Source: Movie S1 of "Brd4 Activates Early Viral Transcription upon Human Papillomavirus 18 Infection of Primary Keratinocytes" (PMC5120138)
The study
The authors package HPV18 genomes in recombinant papillomavirus capsids (quasivirus), infect primary human foreskin keratinocytes, and use siRNA to test what the cellular chromatin adaptor protein Brd4 does early in infection.

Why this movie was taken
It is a toxicity check for the siRNA treatment. Cells were transfected with 20 nM siRNA and infected 24 h later with 100 viral genome equivalents per cell of HPV18 quasivirus (time 0). The keratinocytes are cultured on a background of irradiated feeder cells (murine J2/3T3 fibroblasts). Three stacked panels: top, negative-control siRNA (siCtrl); middle, Brd4 siRNA #6; bottom, Brd4 siRNA #9. Phase contrast in an IncuCyte live-cell microscope, no fluorescent marker. One image every 4 h for 72 h (19 frames); the printed clock runs from day 0, 0:00 to day 3, 0:00. The number before each panel label runs from 0 to 18 and appears to be the frame index. Scale bar 600 µm; each field is 2.99 x 1.84 mm.

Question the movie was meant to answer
How do the cells grow over the three days in each siRNA condition, and does growth or appearance differ between the panels?

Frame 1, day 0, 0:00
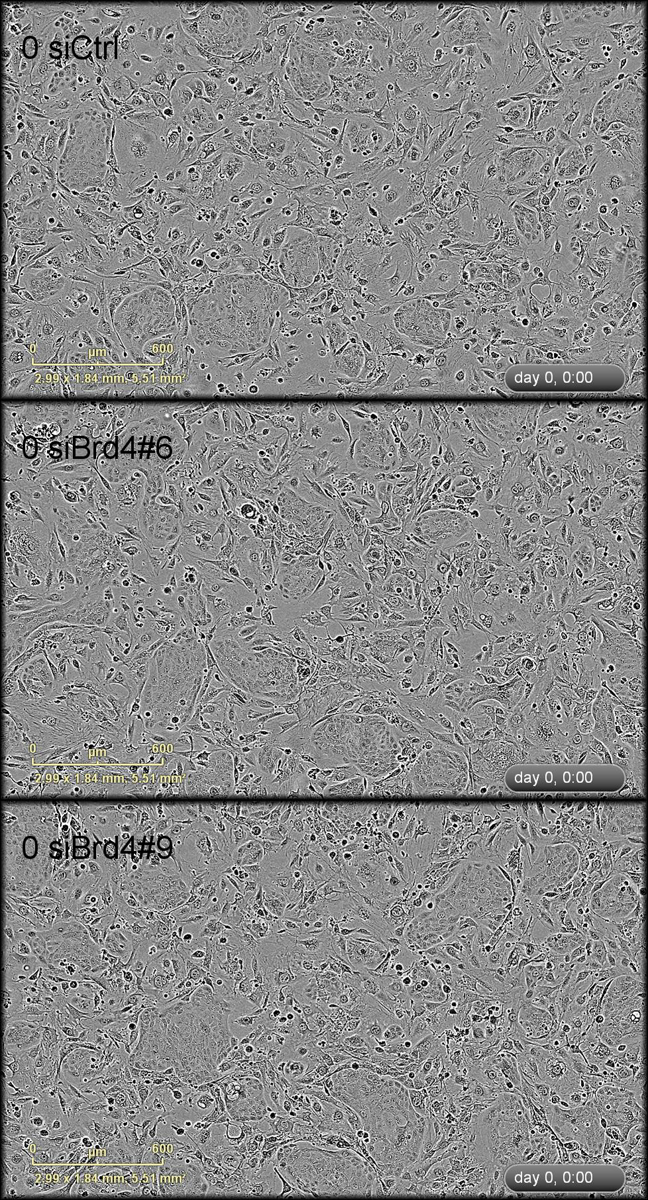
This co-culture pairs primary human keratinocytes, which can divide, with irradiated mouse fibroblasts, which cannot but still supply matrix and growth factors. The keratinocytes hold together through cadherin junctions and desmosomes and grow as tight epithelial islands, normally displacing the feeders as they expand. Brd4 binds acetylated histones and helps RNA polymerase II transcribe many genes, including growth genes; it also partners with the HPV E2 protein. Depleting it could therefore harm the host cells as well as alter viral transcription. HPV genomes also depend on mitosis to reach the nucleus, so slowed division could itself change infection. The movie asks whether the keratinocytes still grow without Brd4.

At time 0, a day after transfection and just as virus is added, all three cultures are subconfluent and broadly alike. Cobblestone colonies, the largest roughly 400 µm across, sit with smooth borders among spindly and spread single cells, most of them probably feeders, some of which line the colony edges. Scattered small round cells and granular clusters occur in every panel; they are probably dying or loosely attached feeders, though some could be mitotic. No Brd4-specific toxicity is evident yet, but phase contrast cannot show knockdown or infection, and colony sizes vary between fields from the start.

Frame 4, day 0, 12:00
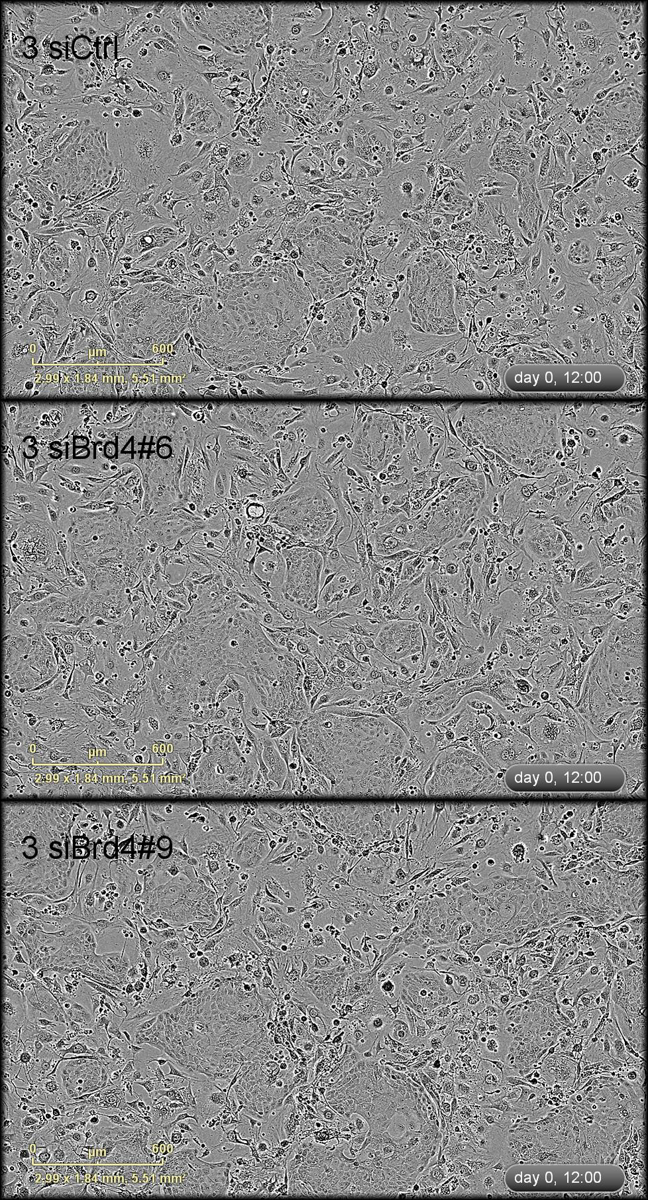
The keratinocyte colonies are now spreading and fusing in all three cultures, so Brd4 siRNA has not stopped the epithelium from advancing. In siCtrl, the two neighbouring lower colonies, still separate at 8 h, touch along part of their border by 12 h, leaving feeders only in the notches above and below the contact. With siBrd4#6, two colonies separated by spindly cells at time 0 are bridged by 4 h over a wedge of feeders and form one broad cobblestone sheet by 12 h. With siBrd4#9, adjacent colonies join within the first 4 h and then extend as a continuous band. The contact times probably reflect how far apart the colonies started as much as the siRNA.

Joining that fast must rely largely on cells flattening and crawling as a group, with cadherin junctions probably sealing edges that touch. Division probably adds cells, but 12 h is short for a keratinocyte cycle, so this interval tests motility and adhesion more than proliferation.

Spindly cells, probably feeders, are pushed into crowded seams along the advancing borders. Small round cells and granular clumps persist in every panel and are densest with siBrd4#9, but that field was already rich in them, so they are weak evidence of toxicity.

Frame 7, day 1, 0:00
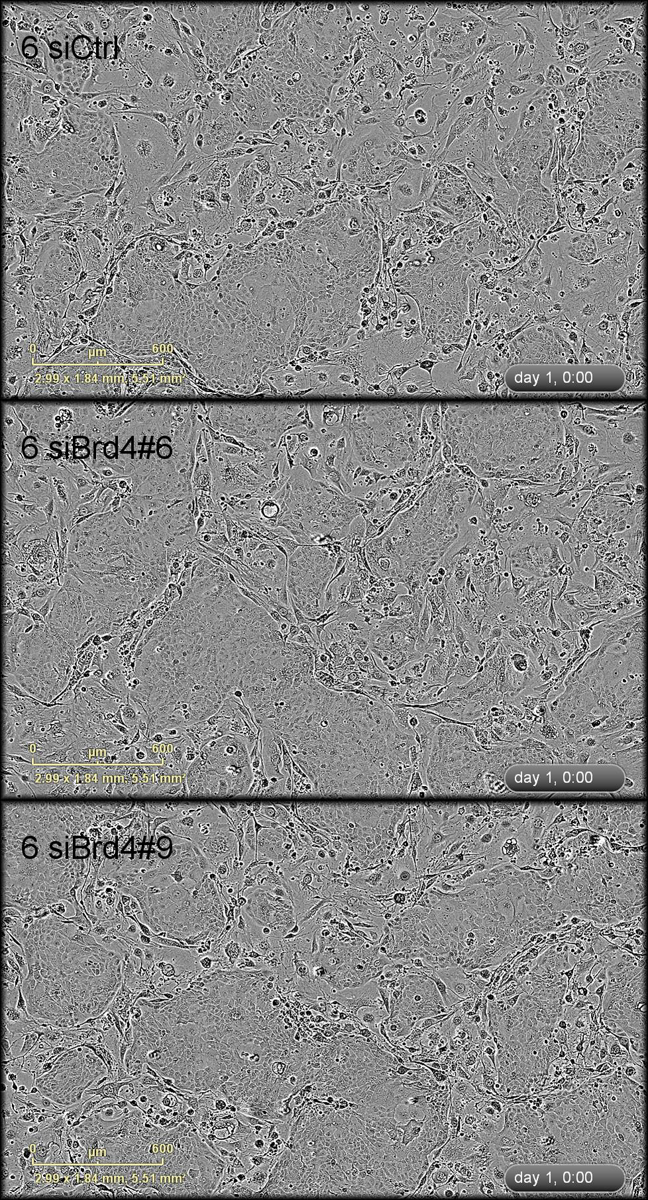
The keratinocyte sheets keep expanding in all three cultures and are now reshaping the feeder layer around them. In siCtrl, the lower colonies that touched at 12 h share a continuous cobblestone by 16 h and form one broad sheet by 20 h. With siBrd4#6, the large sheet widens between two dense cords of spindly cells. With siBrd4#9, the central and lower colonies, still parted by feeders at 16 h, join into one large sheet, and feeders are pressed into a narrow seam along the upper band. Irradiated feeders cannot multiply, so these thickening cords probably reflect crowding; keratinocyte colonies are known to push surrounding 3T3 cells away (PMC5801505). Rounded cells gather in the seams, probably displaced or dying feeders.

The sheets cover more ground yet keep a close-packed cobblestone, which flattening alone would not easily give. Division is therefore probably contributing more than in the first 12 h, though individual mitoses cannot be followed at 4 h intervals.

Neither Brd4 siRNA culture visibly lags siCtrl, which still has wide feeder-filled areas. This argues against strong early toxicity, but not against a modest slowing of division.

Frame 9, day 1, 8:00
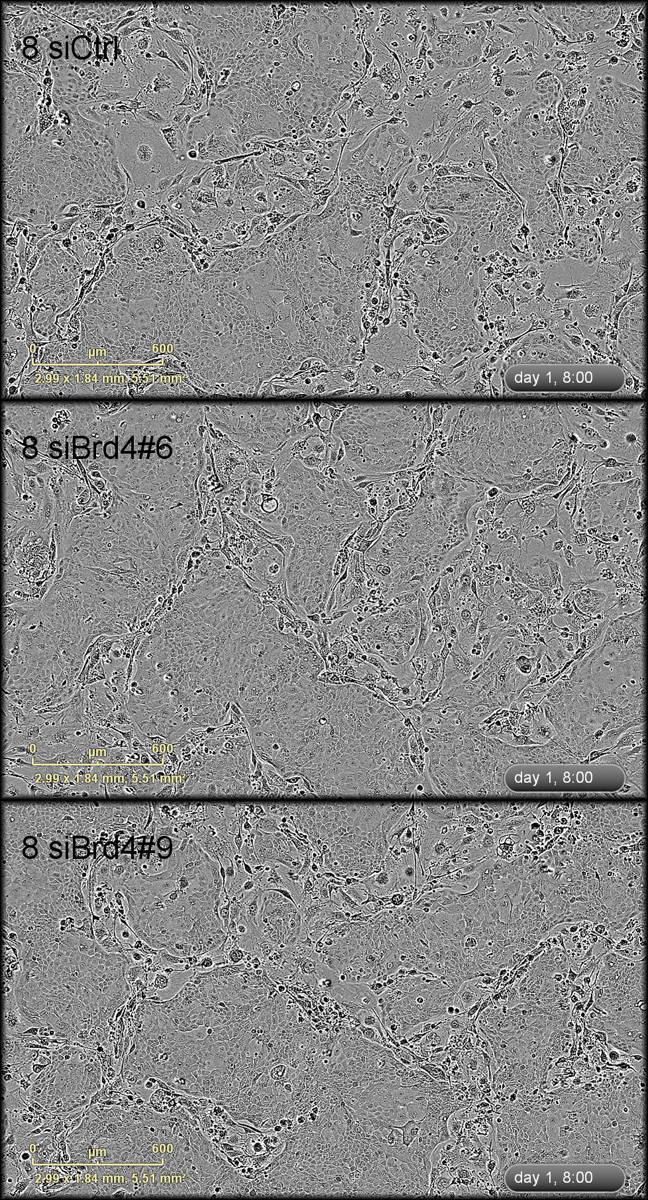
The keratinocyte sheets continue to take ground from the feeders in all three cultures, and the space between them is becoming a network of narrow seams. With siBrd4#9, a small compact island enclosed between the upper band and the diagonal seam spreads into the loosely occupied ground beside it, where flat single cells sat at day 1, 0:00, and the lower feeder area is squeezed into a compact, debris-rich clump. With siBrd4#6, the mixed feeder field shrinks as colonies around it enlarge, and in siCtrl the upper and lower sheets close toward a strip of feeders.

Seams with epithelium on both sides thin but hardly move, whereas fronts facing loosely occupied ground advance further. Opposing sheets probably push against each other and trap feeders between them, blocking direct cadherin contact until those cells detach. Local slowing could therefore be geometric rather than a Brd4 effect.

The sheets stay close-packed as they enlarge, again suggesting division. Coverage looks comparable in the three cultures, without obvious loss of keratinocytes, although starting densities differed.

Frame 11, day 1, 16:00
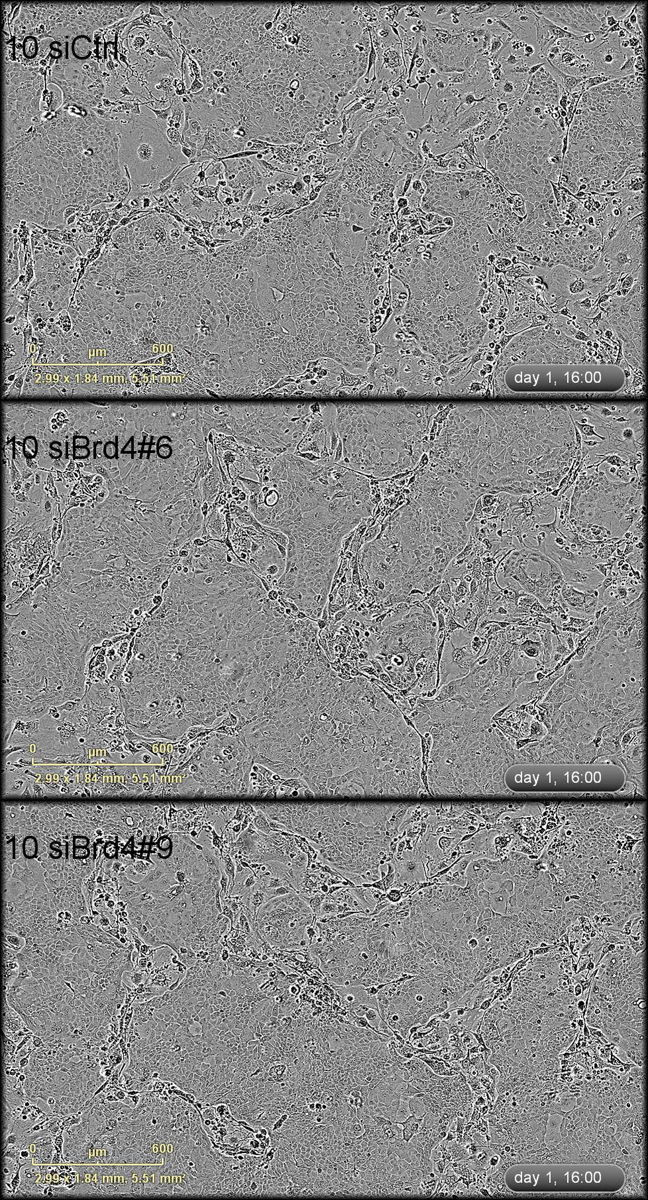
The keratinocyte sheets are now clearing feeders out of the seams, so colonies are coming into direct epithelial contact. With siBrd4#6, the long cord between the left-hand sheets thins to a sparse string of cells ending in a clump, and the lower seam narrows to a single strand. With siBrd4#9, the row of spindly cells between the upper band and the small island below it shortens to a small remnant, and the two epithelia become continuous beside it; the diagonal seam still separates that island from the large central sheet. In siCtrl, the right-hand colony expands into former feeder ground.

A thinning seam probably loses feeders by detachment or by their contraction into neighbouring clumps, since pressure from both sides leaves little substrate to hold. Where the row shortens, the keratinocytes can probably form cadherin junctions across the gap. Some broad, flat cells remain embedded in the epithelium, and these could be surviving feeders or enlarged, differentiating keratinocytes.

Both Brd4 siRNA sheets stay intact and keep advancing, which again argues against gross toxicity. As the sheets near confluence, coverage becomes a poorer measure of division.

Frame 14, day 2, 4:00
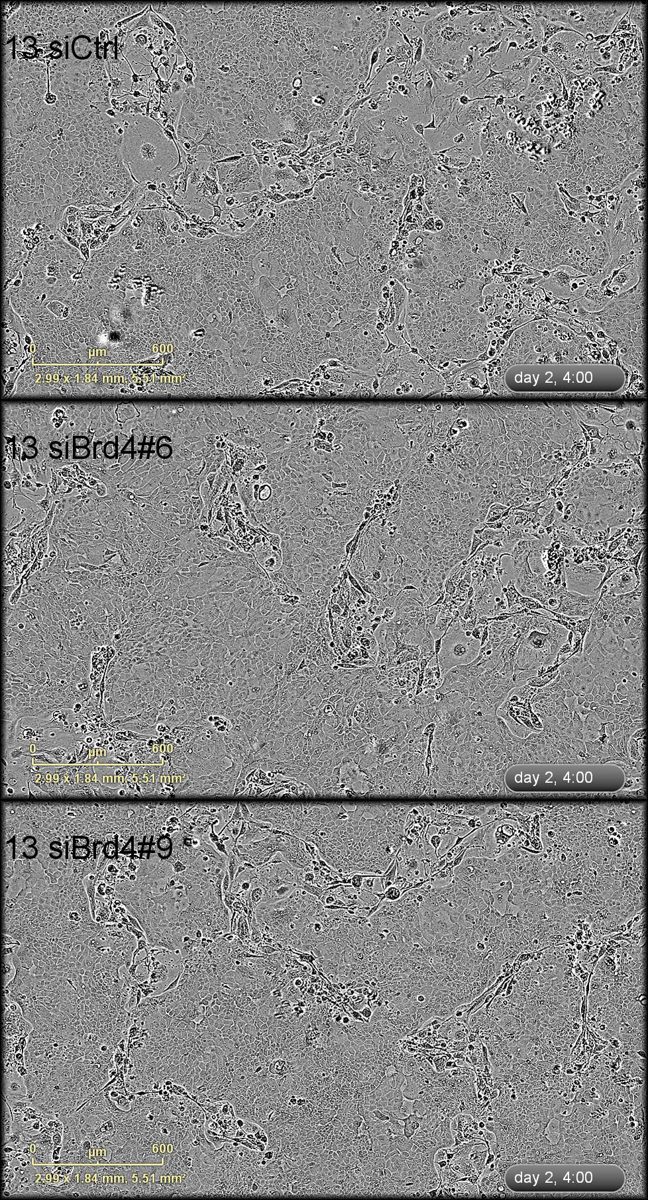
The keratinocyte sheets are now breaking the feeder network into islands, and epithelium is closing across the gaps. With siBrd4#6, the lower strand separates from the central feeder ring by day 1, 20:00 and then shortens to a lone spindle-shaped remnant. The cord between the left-hand sheets largely disappears, and by day 2, 0:00 the long central cord has lost its upper end and the diagonal cord has parted from the ring. Cobblestone cells occupy each gap. With siBrd4#9 the diagonal seam splits in two by day 2, 0:00. In siCtrl the vertical seam comes apart into two pieces, with only scattered debris between them by day 2, 4:00, and the lower-left seam retracts into a clump.

Broken cords tend to shorten, as they would if the feeders were contractile and under tension. Detachment of end cells, feeder death or pushing by the flanking sheets would look the same at 4 h intervals. Keratinocytes then move in and probably form junctions.

Very large, flat cells persist among the feeders with siCtrl and siBrd4#6, so they are not Brd4-specific; they may be irradiated, polyploid feeders or senescent keratinocytes. Seams break up in all three cultures over the same hours, which again argues against gross toxicity.

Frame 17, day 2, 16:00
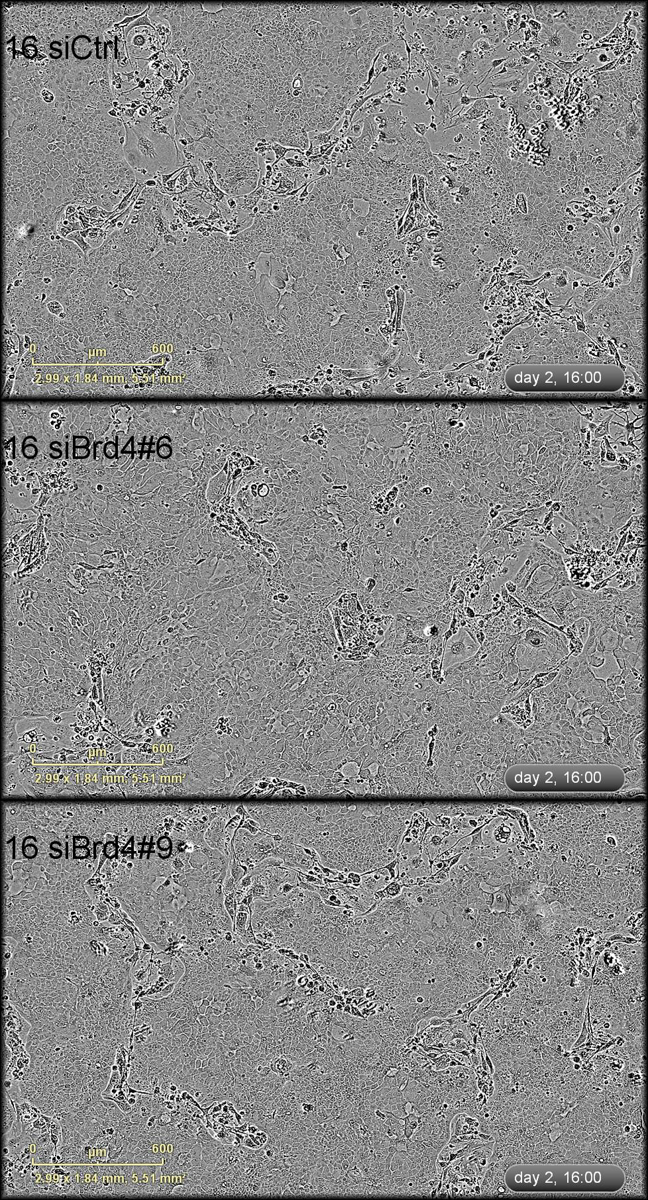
The keratinocytes are now nearly confluent, and the remaining change is mostly feeder cords breaking and contracting while epithelium fills behind them. With siBrd4#6, the long central cord breaks by day 2, 8:00. Its upper piece stays about 440 µm long until 12:00, then collapses to a clump about 170 µm across by 16:00, while the lower part compacts steadily from about 460 to 340 µm into an island ringed by cobblestone. A second cord, toward the upper right, stays continuous until 12:00 and has lost its upper stretch by 16:00. An elastic cord would recoil at once, so the delay in the upper piece suggests its cells held on and later lost adhesion or died; contraction may still draw the remnant together.

In siCtrl the two pieces of the vertical seam persist as compact remnants. A giant flat cell beside the upper-left feeders loses about a quarter of its smooth area and turns from rounded to angular, but it keeps a clear nucleus and border, so it is being squeezed or is retracting rather than visibly dying. With siBrd4#9 the right-hand seam also divides, but others persist.

No Brd4 siRNA sheet thins or detaches. Cobblestone becomes coarser in parts of siBrd4#6 and not in the other two cultures, which could mean fewer, larger cells; with coverage nearly saturated, only cell counts could test that.

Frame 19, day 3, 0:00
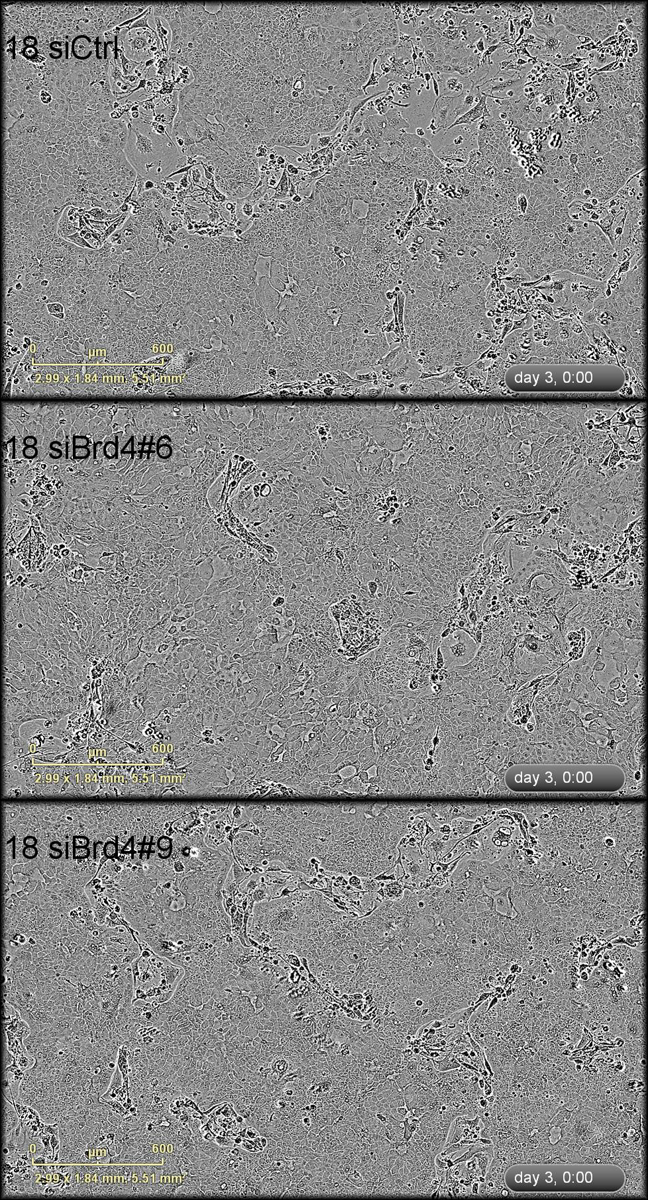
The keratinocytes finish the three days as nearly continuous epithelium in all three cultures, with feeders confined to shrinking islands. With siBrd4#9, the thin feeder strands on the left break by day 2, 20:00, leaving three separate clumps with cobblestone between them by day 3. With siBrd4#6, the arched cord on the right breaks into remnants, while in siCtrl the lower-left feeders draw into a rounded clump. The thinnest strands go first and thick seams persist, as expected if few adhesions hold a thin strand in place. The giant flat cell in siCtrl is still there, smaller but with its nucleus intact.

Close up, patches of keratinocytes are larger, more elongated and more irregular with siBrd4#6 than with siBrd4#9, whose finer cobblestone resembles siCtrl. Averaged over the field, the spacing of cell outlines differs only slightly, so the change is patchy. Enlargement could reflect slower division or early differentiation, but because the two siRNAs do not share it, it may come from an off-target effect, unequal knockdown or field variation.

Neither siRNA causes gross death, detachment or failed expansion, and small dark bodies are fewer than at time 0 in every culture. Coverage cannot exclude modestly slower division, and nothing here reports Brd4 level or HPV18 transcription.

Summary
Keratinocytes grow as cohesive colonies that take ground from irradiated feeders, which support them but cannot replace themselves. At day 0, 0:00 all three cultures hold separate cobblestone islands among spread single cells. By 12 h neighbouring colonies touch or merge in all three cultures, probably mainly by flattening and collective crawling, and the lower siCtrl pair is continuous by 16 h. By day 1, 0:00 broad sheets have pressed the feeders into cords. The sheets then enlarge while staying close-packed, so division probably contributes increasingly.

From day 1, 16:00 the seams thin, and by day 2, 4:00 many have broken into islands. Cobblestone fills the gaps, probably sealed by cadherin junctions and desmosomes. Feeder remnants shorten into clumps, some only hours after breaking. By day 3, 0:00 all three cultures are nearly continuous epithelium with feeder islands. Neither Brd4 siRNA sheet thins or detaches, although patches of keratinocytes look larger and more irregular with siBrd4#6.

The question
The movie answers this partly. Keratinocytes expand from islands to near-confluence in every condition, on a similar schedule (compare day 0, 0:00 with day 1, 0:00, day 2, 4:00 and day 3, 0:00). From day 1, 0:00 to day 3, smooth, epithelium-like ground rises from about 55 to 67% of the field in siCtrl and siBrd4#6, and from 44 to 61% with siBrd4#9. Small dark bodies do not accumulate over the three days. Gross toxicity is therefore unlikely. Appearance differs mainly in the coarser, patchy cobblestone of siBrd4#6, suspected at day 2, 16:00 and clearer at day 3, 0:00; siBrd4#9 resembles siCtrl.

Coverage combines division, spreading and feeder loss, and saturates late, so slower division remains possible. One field per condition, with unequal starting colonies, limits comparison. Knockdown and infection are not visible.

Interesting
1. Feeder cords break and then shorten into clumps, most clearly with siBrd4#6 between day 1, 16:00 and day 3. One fragment stays about 440 µm long for at least 4 h after its cord breaks by day 2, 8:00, then collapses to about 170 µm by 16:00. That delay argues against simple elastic recoil; later loss of adhesion, feeder death, keratinocyte pushing or slow contraction are all possible. Imaging labelled feeders every few minutes, cutting cords by laser or inhibiting myosin would separate these.

2. Keratinocytes become larger and less regular in patches with siBrd4#6 but not siBrd4#9. This could mean slower division, early differentiation or an off-target effect. The patches are clear in this field, but the field-wide difference in outline spacing is small and depends on how outlines are drawn. Cell counts, EdU, involucrin staining and rescue with siRNA-resistant Brd4, across replicate fields, would separate the causes.

3. In siCtrl, a very large flat cell near the upper-left feeders is present from day 0, 0:00 and holds its place to day 3, 0:00. As epithelium closes around it from day 1, 16:00, it loses roughly half its smooth area and becomes angular, yet keeps its border and nucleus. It may be a polyploid feeder or a senescent keratinocyte that keratinocytes cannot readily displace. Its identity is a guess; species-specific nuclear markers, keratin 14, DNA content and senescence staining would help.

